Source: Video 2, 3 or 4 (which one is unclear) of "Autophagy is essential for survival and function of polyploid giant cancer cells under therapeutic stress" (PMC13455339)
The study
The authors treat human breast (MDA-MB-231) and ovarian (HEY) cancer cells with paclitaxel, which leaves enlarged, often multinucleated PGCCs. These later give rise to daughter-cell colonies, which still contain some PGCCs. The authors test what autophagy does in these cells, using the inhibitor Bafilomycin A1 (BafA1).

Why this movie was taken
It belongs to the migration assay. A confluent layer on collagen was scratched with a pipette tip, washed, incubated with Hoechst and imaged live. The single grey channel appears to be Hoechst, so only nuclei are seen; PGCCs were identified by large nuclear area. The dark vertical band is the scratch. Videos 3 and 4 show daughter-cell PGCCs with DMSO (control) or BafA1 (100 nM in short assays); Video 2 follows a PGCC near the scratch, treatment not stated. The cell line is not stated. All three last 12 h; no clock or scale bar is printed.

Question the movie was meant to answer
Do cells, and PGCCs in particular, change position relative to the scratch over 12 h, and how?

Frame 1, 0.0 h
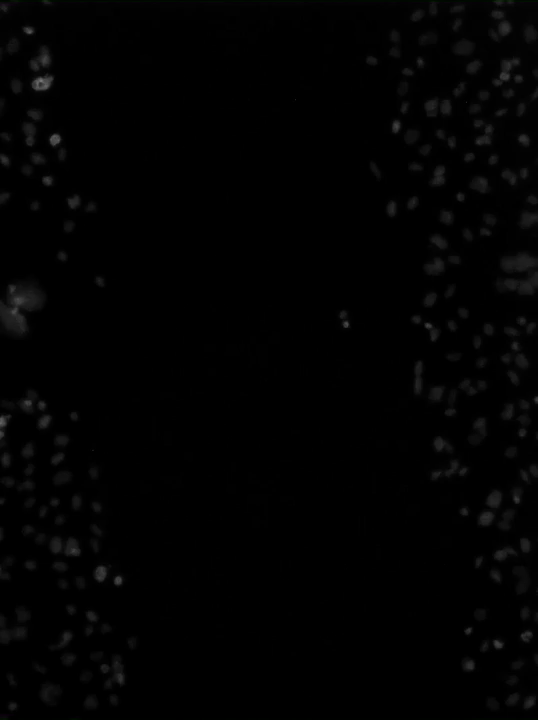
The cancer-cell sheet has just lost a strip of cells to the pipette tip, so the cells along both margins now face open collagen. Hoechst binds DNA and shows only nuclei, so lamellipodia, cell borders and autophagosomes are invisible, and any migration must be read from nuclear displacement. In other scratched carcinoma layers, edge cells lose contact on one side, polarize through Rac-driven actin protrusion, grip collagen through integrins and pull their nuclei forward by actomyosin contraction. The experiment asks whether PGCCs, with their much larger nuclei and cell bodies, can do this too, and in Videos 3 and 4 whether blocking lysosomal degradation with BafA1 alters it.

At this point the wound is wide and almost empty. Most nuclei are small ovals, but a giant, lobed or paired nuclear mass sits at the left margin beside a thinly populated stretch, many times the area of its neighbours and so very probably a PGCC. Another cluster of large nuclei lies deep in the right-hand sheet and could be a second, multinucleate one. A few compact, bright nuclei have denser chromatin, perhaps mitotic or dying; the tiny bright pair inside the gap may be a stranded cell or apoptotic fragments. One frame cannot show movement.

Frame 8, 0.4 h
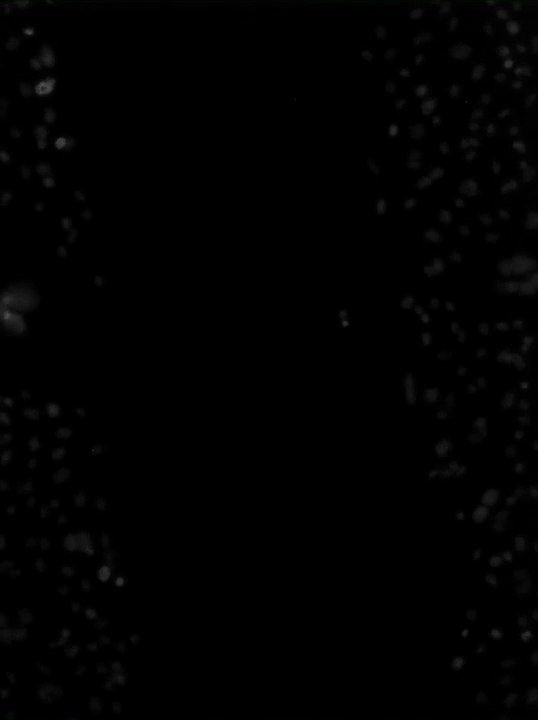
Cells on both margins have begun moving into the wound within the first half hour. Along the right edge, several leading nuclei advance by roughly half a nuclear length or more, while others barely shift. On the left, a bright edge nucleus and a large paired one deeper in the sheet also move toward the gap. The two sheets move in opposite directions, each toward the wound, so this is cell movement rather than stage drift. The unequal steps suggest cells advancing individually, probably with loose junctions and newly formed protrusions pulling on collagen, rather than an intact sheet sliding forward.

The putative PGCCs behave differently. The giant lobed nucleus at the left margin shifts slightly away from the wound and changes outline, perhaps because the cell body is recoiling or reorienting, while the large-nucleus cluster in the right sheet hardly moves. The pair stranded in the gap also stays put, which fits dead or poorly attached material. General dimming probably reflects focus or bleaching, not DNA loss.

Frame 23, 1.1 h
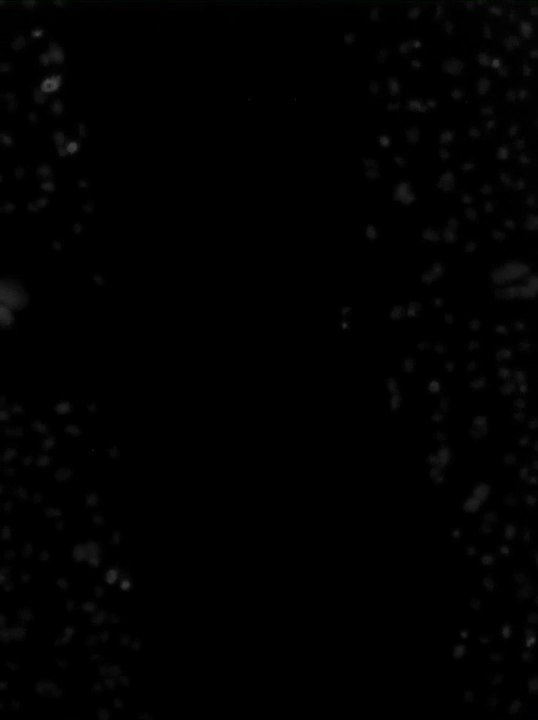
Cells on both margins keep advancing, but each on its own course: one right-edge nucleus travels farther along the wound than into it, while another steps straight into the gap and several left-edge nuclei move steadily inward. This supports loosely coupled crawling, in which each cell's adhesions and contacts probably set its direction.

The putative PGCCs now diverge, and they are not slow. The large paired nuclei on either side each travel more than one small-nucleus diameter, diagonally toward the gap and along it, farther than most edge cells, and the large-nucleus cluster in the right sheet, nearly still before, follows by almost one diameter. The giant lobed nucleus on the left continues backing away and is leaving view, also by more than one small-nucleus diameter. Persistence over two intervals makes brief recoil less likely and suggests active migration, or a poorly anchored cell being displaced.

Near the right edge, neighbouring nuclei draw together into a lobed mass, either in one multinucleate cell or in overlapping cells. The stranded pair separates slightly without net travel, perhaps as apoptotic fragments, though late division is possible.

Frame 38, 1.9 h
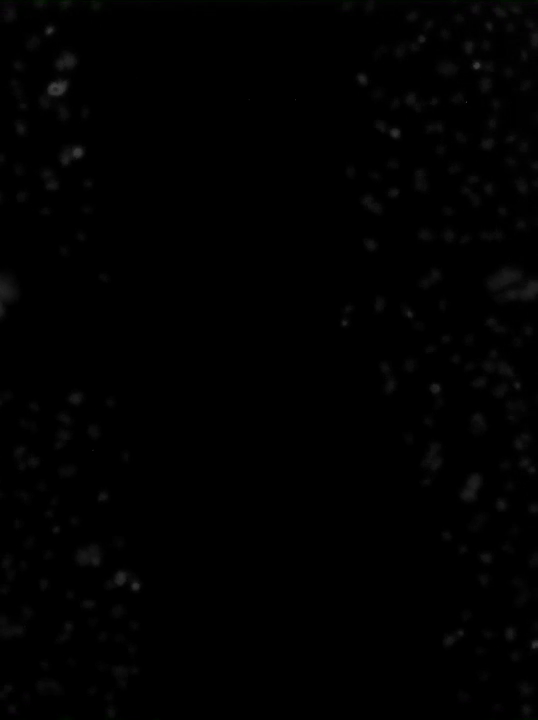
Both margins advance at a similar average pace, near half a small-nucleus diameter over this interval, but one group on the right far exceeds it. The lobed nuclear mass there travels about three small-nucleus diameters into the wound, mostly in the first half of the interval, while stretching from a compact clump into a short chain. A separate nucleus now lies behind it. If that nucleus came from the clump, several overlapping cells are more likely than one PGCC; a multinucleate cell rearranging its nuclei under cytoskeletal pulling remains possible.

Its neighbours do not share that motion: one leading nucleus travels along the wound, a bright one steps back into the sheet, and two adjoining nuclei part as one moves forward. Weak cell-cell coupling probably permits this, and left-edge steps are just as variable.

The putative PGCCs move unequally. The right large pair travels more than one small-nucleus diameter, mainly along the wound, while the right cluster and the left pair only creep. Nuclear size alone therefore does not set the pace. The giant left nucleus keeps withdrawing, and the stranded pair stays put.

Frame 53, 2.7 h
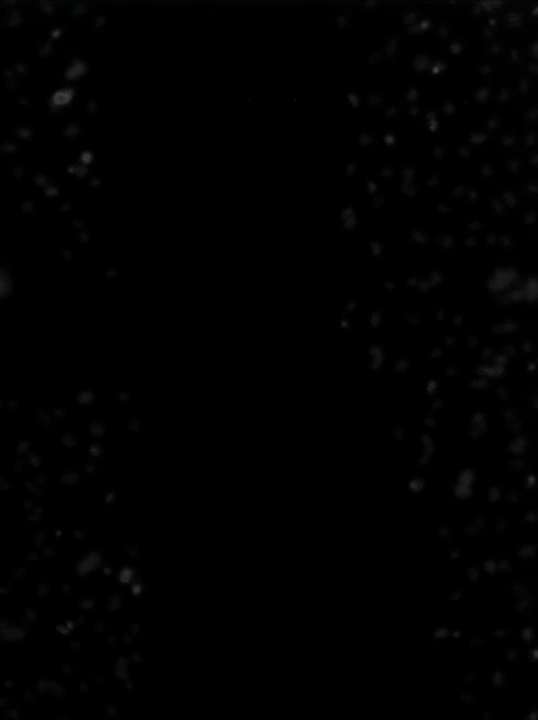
Both edges are still crawling into the wound, with the right lobed mass far ahead of its neighbours. It gains another two small-nucleus diameters or so, diagonally and mostly early in the interval, then slows and rounds up; its parts staying together revives the single multinucleate cell as a possibility. Just behind it, one nucleus slips slightly back, while farther along that edge a loose clump opens into a curved chain as a bright nucleus sits at the front. Left-edge nuclei advance at a similar average pace, some mainly along the wound.

Among the putative PGCCs, the large paired nucleus on the right moves diagonally by almost one small-nucleus diameter and the left one mainly elongates and shifts along the edge. The right cluster barely moves, and the giant left nucleus has almost left view.

A ring-shaped nucleus on the left drifts forward without losing its hollow centre. A lasting ring fits a doughnut nucleus, perhaps from abnormal mitotic exit, better than a brief prometaphase, though mitotic arrest is possible.

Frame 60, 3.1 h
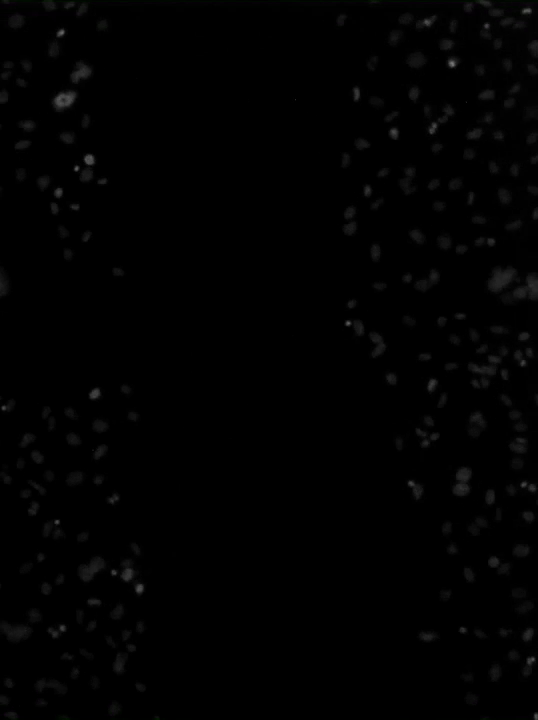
Cells at both margins continue to crawl individually. On the right, a leading cell reaches the stranded pair: its nucleus advances by about its own length and comes to lie beside the brighter body, which has barely moved since the scratch. This cell is therefore meeting compact debris or a dead cell left in the gap. Farther along, one elongated nucleus moves woundward as its small neighbour drops back, so these were probably separate cells with weak contact. Left-edge cells advance at least as far, on average, as right-edge ones.

Sharper focus now clarifies several nuclei. The lobed leader at the right edge has nearly stopped and resolves into two touching, ordinary-sized nuclei, so it is better read as a binucleate cell or two adjacent cells than as a giant nucleus. The large pair deeper in the right sheet also resolves into two rounded nuclei, and the right cluster into several lobes, which fits multinucleation, though cell borders remain unseen. Neither travels appreciably. The ring-shaped nucleus keeps its hole, further favouring a stable doughnut over a brief prometaphase.

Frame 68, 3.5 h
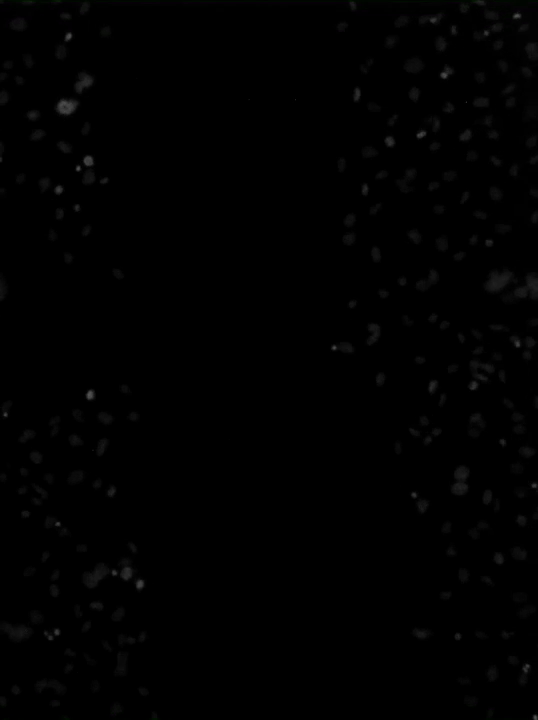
The fastest cell at the right margin now makes a clear run into the wound. Its nucleus moves more than one nuclear length, diagonally into the gap and along the edge, and turns its long axis toward the gap. The bright body that had lain still in the gap for three hours moves off with it and stays just ahead. Because it was there before the cell arrived, it is not this cell's micronucleus; the cell is probably dragging a dead-cell fragment on its surface or has engulfed it, which nuclei alone cannot separate. Living cells of several normal tissue types can engulf dead cells of their own kind (PMC7864402). Another speck-nucleus pair farther along that edge also moves together, but along the wound and slightly back, so carrying a fragment does not set direction.

The former lobed leader slides along the edge as its two nuclei part a little. A different elongated pair, nearer the fragment-carrying cell, curls into a crescent. A neighbour steps about one nuclear length woundward, while others hardly move, again fitting individual crawling.

The putative PGCC nuclei creep at most: the right cluster edges slightly woundward and the right pair stays nearly still. On the left, the ring-shaped nucleus drifts woundward and along the edge, its hole fainter but still visible.

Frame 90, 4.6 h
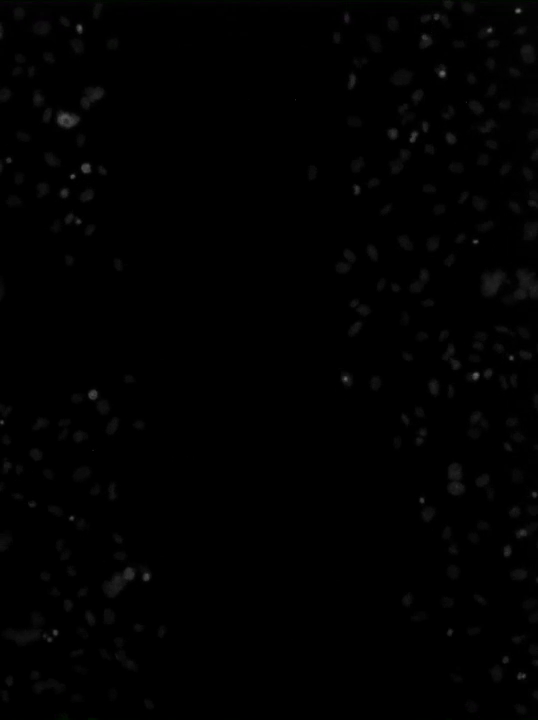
Leadership at the right margin changes hands, because individual cells there start and stop moving woundward. One edge nucleus first slips along the margin, then jumps into open collagen, mostly in the middle of the interval, and now leads by well over its own length. Meanwhile the former front-runner turns along the margin and slightly back. The fragment it collected from the gap lags, then overlaps the nucleus, as attached or engulfed material would. Such switching probably reflects protrusions and adhesions being remodelled cell by cell.

Neighbouring pairs behave differently. The crescent opens into two clearly separated nuclei, favouring two cells over one bent nucleus, though a shared cytoplasm cannot be excluded. The former lobed leader instead slides about three small-nucleus diameters along the margin, and its two nuclei, which had parted, swing back into contact.

The large lobed nucleus in the lower left sheet advances steadily by more than one small-nucleus diameter and closes on its bright neighbour. If it is a PGCC, it is migrating clearly while its counterparts on the right only creep woundward. The ring-shaped nucleus keeps its hole and drifts mainly along the wound with nearby cells, suggesting some local coordination.

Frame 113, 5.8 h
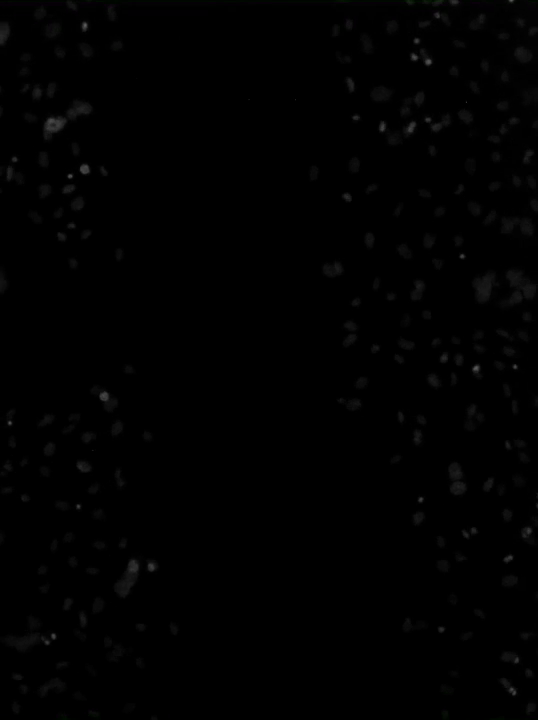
The edge cells still migrate individually, and the right-margin leader has stalled: its nucleus barely moves in open collagen. Behind it, the former lobed leader's two nuclei overlap early and advance together by over one small-nucleus diameter. Their reunion fits one binucleate cell or two adhering cells. The former front-runner slides along the margin, mostly early on, while its collected fragment dims and moves from over the nucleus to its wound side; digestion is possible, but so are breakup and focus.

The putative PGCCs diverge. The right-hand multilobed cluster moves woundward by over half a small-nucleus diameter, with its lobes lying around a dim centre as more of it enters view. The lower-left lobed nucleus also advances, alongside its two bright neighbours. The ring-shaped nucleus and its large neighbour instead back away together at a nearly constant spacing, perhaps mechanically linked. Large nuclei evidently don't prevent migration, but direction remains cell-specific.

Deep in the right sheet, one rounded nucleus becomes ring-like at 5.4 h and collapses into a compact bright dumbbell by 5.8 h, as mitotic chromosomes could. Nearby, two faint nuclei shrink together into a compact bright pair. That pair did not come from one dividing nucleus, so synchronous apoptotic condensation is more likely.

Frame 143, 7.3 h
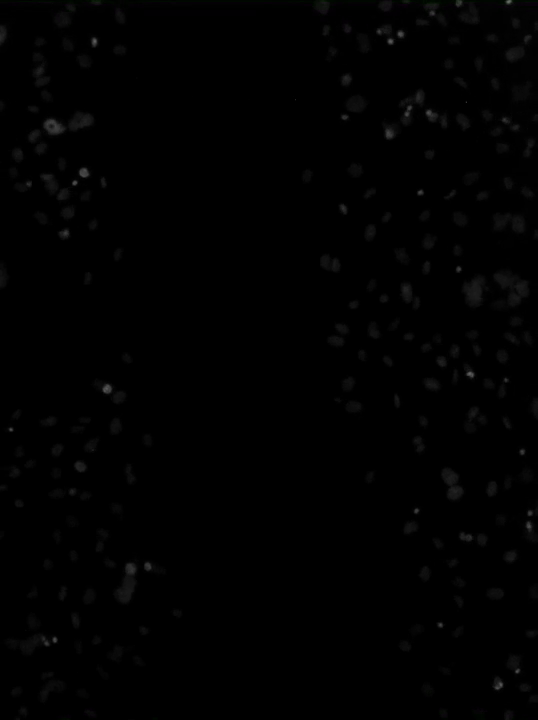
The right margin keeps closing the wound slowly, cell by cell, while the left front makes almost no net advance; the gap remains wide open. Near the lower right margin, an elongated nucleus holds back at first, then moves more than its own length into open collagen, while farther along that edge two close nuclei advance early and then slow. The leader gains little. These bursts and pauses fit intermittent protrusion and adhesion turnover in each cell.

The right multilobed cluster moves differently, creeping woundward steadily with its lobes together. This is persistent but slow migration of a probable PGCC. The lower-left lobed nucleus has now stalled. The ring-shaped nucleus holds position and keeps its hole while its large neighbour swings along the wound without changing its distance, which supports a mechanical link or shared cytoplasm.

Deep in the right sheet, the dumbbell-shaped condensed nucleus re-expands by 6.6 h into one nucleus, with no sister apparent. It probably left mitosis without dividing, a known route to polyploidy, though overlapping daughters remain possible. The compact bright pair beside it stays condensed. Another faint oval nucleus shrinks into a compact bright body midway through the interval and stays so, so apoptosis is likely there.

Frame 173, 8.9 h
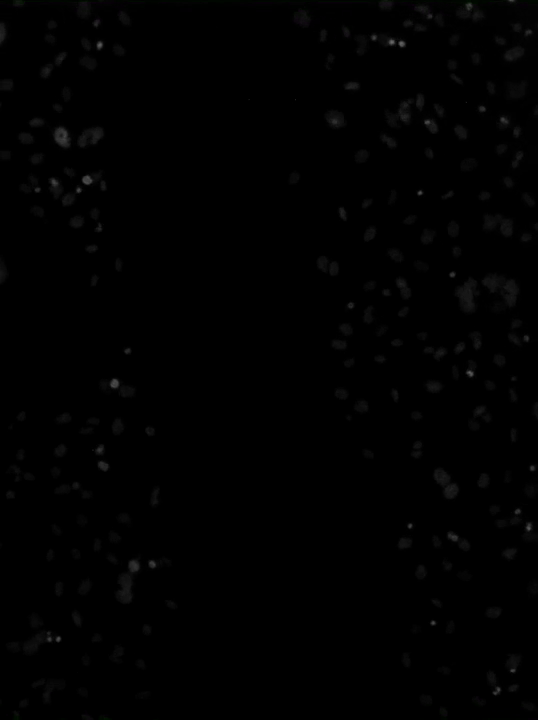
Large-nucleus cells are now migrating clearly. At the upper right margin, an enlarged nucleus advances about its own length, mostly early, and comes to overlap a bright speck that had lain several small-nucleus diameters ahead of it earlier. That distance makes a micronucleus less likely than debris being crossed or engulfed. The multilobed right cluster and the right pair keep creeping woundward, while the lower-left lobed nucleus stalls. The ring-shaped nucleus and its large neighbour travel diagonally woundward together, still at the same spacing, with smaller cells following a similar course, which supports local coordination on the left. The right-edge leader also resumes a slow, steady advance.

Some left-edge cells may be dying. Two faint oval nuclei shrink into compact, brighter bodies, one by 7.9 h and the other by 8.1 h, and neither divides, favouring apoptosis over mitosis. Farther up, a bright speck separates from a dim nucleus at 8.1 h, and fragments later appear beside another cell. Debris may have been shed and carried there, but its identity across that jump is uncertain.

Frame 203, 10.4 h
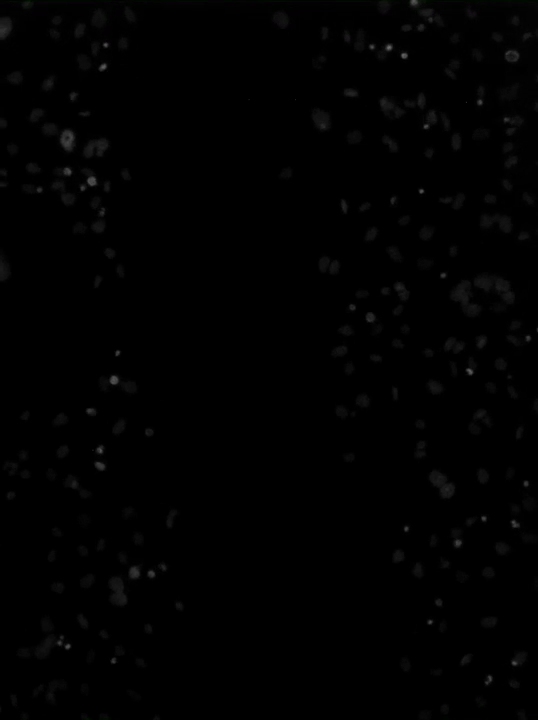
The right margin gets a new front-runner, now an enlarged nucleus about three times the typical area: the large one farthest up moves steadily into the gap by more than its own length and just overtakes the slowly advancing former leader. Another large nucleus below it also advances, with its bright speck still over it, so speck and nucleus probably travel together. On the left, a bent nucleus glides diagonally woundward, and a dim cell leaves the group beside the ring-shaped nucleus for open collagen.

The right multilobed cluster creeps woundward and keeps its lobes in a ring around a dim centre. That fits one multinucleate PGCC, its nuclei perhaps arranged by microtubules around clustered centrosomes. The lower-left lobed nucleus retreats slightly, and the giant left one no longer withdraws.

Deep in the right sheet, a probable PGCC changes abruptly. Its oval nucleus, about three times the typical area, is ordinary at 9.3 h, rounds into a compact bright body by 9.7 h and shows a bright rim by 10.0 h. Apoptotic chromatin condensation and mitotic entry with arrest both fit. Nearer the right margin, a faint ordinary-sized nucleus also brightens by 9.7 h and stays compact without dividing.

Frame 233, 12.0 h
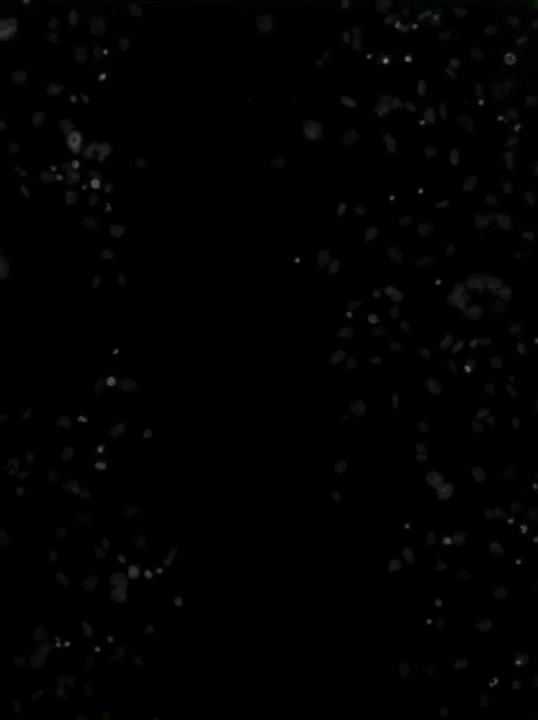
Migration continues cell by cell to the end, and large nuclei remain compatible with leadership. The enlarged right-margin front-runner advances steadily by nearly its own length; the former leader and the speck-bearing large nucleus move diagonally into the gap. Two smaller right-edge nuclei instead run along the margin for several nuclear lengths, fastest after 11.2 h, probably because adhesions and contacts steer each cell separately. The dim left-edge cell moves farther into open collagen.

The right multinucleate ring still creeps woundward, by nearly one small-nucleus diameter, while the large pair almost stops. The lower-left lobed nucleus stalls, and the doughnut nucleus edges woundward with its hole intact. Nuclear size alone therefore doesn't predict movement here.

The bright-rimmed nucleus deep in the right sheet persists undivided, making ordinary prometaphase less likely than apoptosis or mitotic arrest. A bright speck appears in the gap by 11.0 h and then stays put, probably settled debris or a dead-cell fragment. The wound remains wide open at 12 h; without the treatment's identity, this cannot be attributed to BafA1.

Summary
After the scratch, cells on both margins crawl into open collagen, probably by Rac-driven protrusion and integrin grip, though Hoechst shows only their nuclei. Both margins move within 0.4 h. The front advances fastest in the first 3.5 h, and individual nuclei slow to about half their starting speed by the end. The left front pauses between 5.8 and 7.3 h, while the upper right margin keeps producing leaders until 12 h. Neighbours start, stop and turn separately on the right; on the left, cells within about three nuclear diameters tend to share direction. The gap narrows by roughly 35 to 40% but stays open.

The probable PGCCs mostly take small, persistent steps, and these add up. The large nuclear pair in the right sheet travels almost straight, diagonally woundward, by over four small-nucleus diameters in the first 3.1 h, about twice the typical nucleus on that side, then pauses from 4.6 to 6.9 h and creeps. The lower-left lobed nucleus gains nearly six small-nucleus diameters by 5.8 h, then stalls. The giant left one withdraws until about 4 h, then stays at the border. Condensed nuclei accumulate, suggesting some death. I saw no convincing completed division; one nucleus condensed and re-expanded as a single nucleus. Images are about 23 minutes apart, so faster events are missed.

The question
Partly answered. Cells clearly change position: the 0.0, 3.5 and 12.0 h frames show both margins displaced woundward by unequal, cell-by-cell steps. Probable PGCCs can move too. The right pair and multilobed cluster move inward across the 0.0, 3.5, 7.3 and 12.0 h frames, and a nucleus three times the typical area leads the upper right margin from 10.4 h. The giant left nucleus moves away from the wound by 1.9 h, so direction varies between cells. Slow but persistent PGCC migration is known from paclitaxel-treated MDA-MB-231 cells on collagen (PMC6085392); the straight paths here fit the persistence, but with so few cells I cannot say whether PGCCs are slower overall. Another of the paper's recordings traces one cell toward a scratch and matches Video 2, so this one is probably Video 3 or 4. Its likely partner also leaves the gap open at 12 h. With neither labelled, and one field each, the movie says nothing about BafA1, and nuclei alone cannot show the mechanism.

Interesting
1. The right-hand cluster changes from elongated rows of lobes at 0.0 h to lobes around a dim centre by about 6 to 8 h, a ring kept to 12.0 h while creeping woundward. Part of the change is the far side entering view. One multinucleate cell may be gathering its nuclei around clustered centrosomes. I am moderately sure it is one cell, and unsure of the cause. A membrane label with centrosome and microtubule markers, plus nocodazole or dynein inhibition, would test it.

2. A doughnut nucleus on the left keeps its hole for 12 h, and from 3.5 h a large neighbour circles it at a nearly constant distance, as if linked or in the same cell. The persistence is clear. Ring-shaped (toroidal) nuclei are described as a marker of chromosomal instability (PMC10822581); an origin in faulty mitotic exit here is a guess. Lamin and H2B reporters with a membrane label, followed from before mitosis, would show how it forms.

3. Compact bright nuclei and specks are more numerous at 12.0 h than at 3.8 h, and several arose by shrinkage of faint nuclei without division, including, at 9.3 to 9.7 h, one enlarged nucleus in the right sheet that may instead be arrested in mitosis. Apoptosis is likely for most, but delayed drug damage, BafA1 and Hoechst phototoxicity are all possible causes. A caspase-3/7 reporter, with treatment-matched and low-light controls, would distinguish them.

4. A bright body stranded in the gap lies still for 3.1 h, then travels with the first right-edge cell to reach it and later dims. Engulfment and digestion would fit, as would dragging and breakup. A membrane label with a lysosomal pH reporter would tell, and BafA1 should block any digestion.

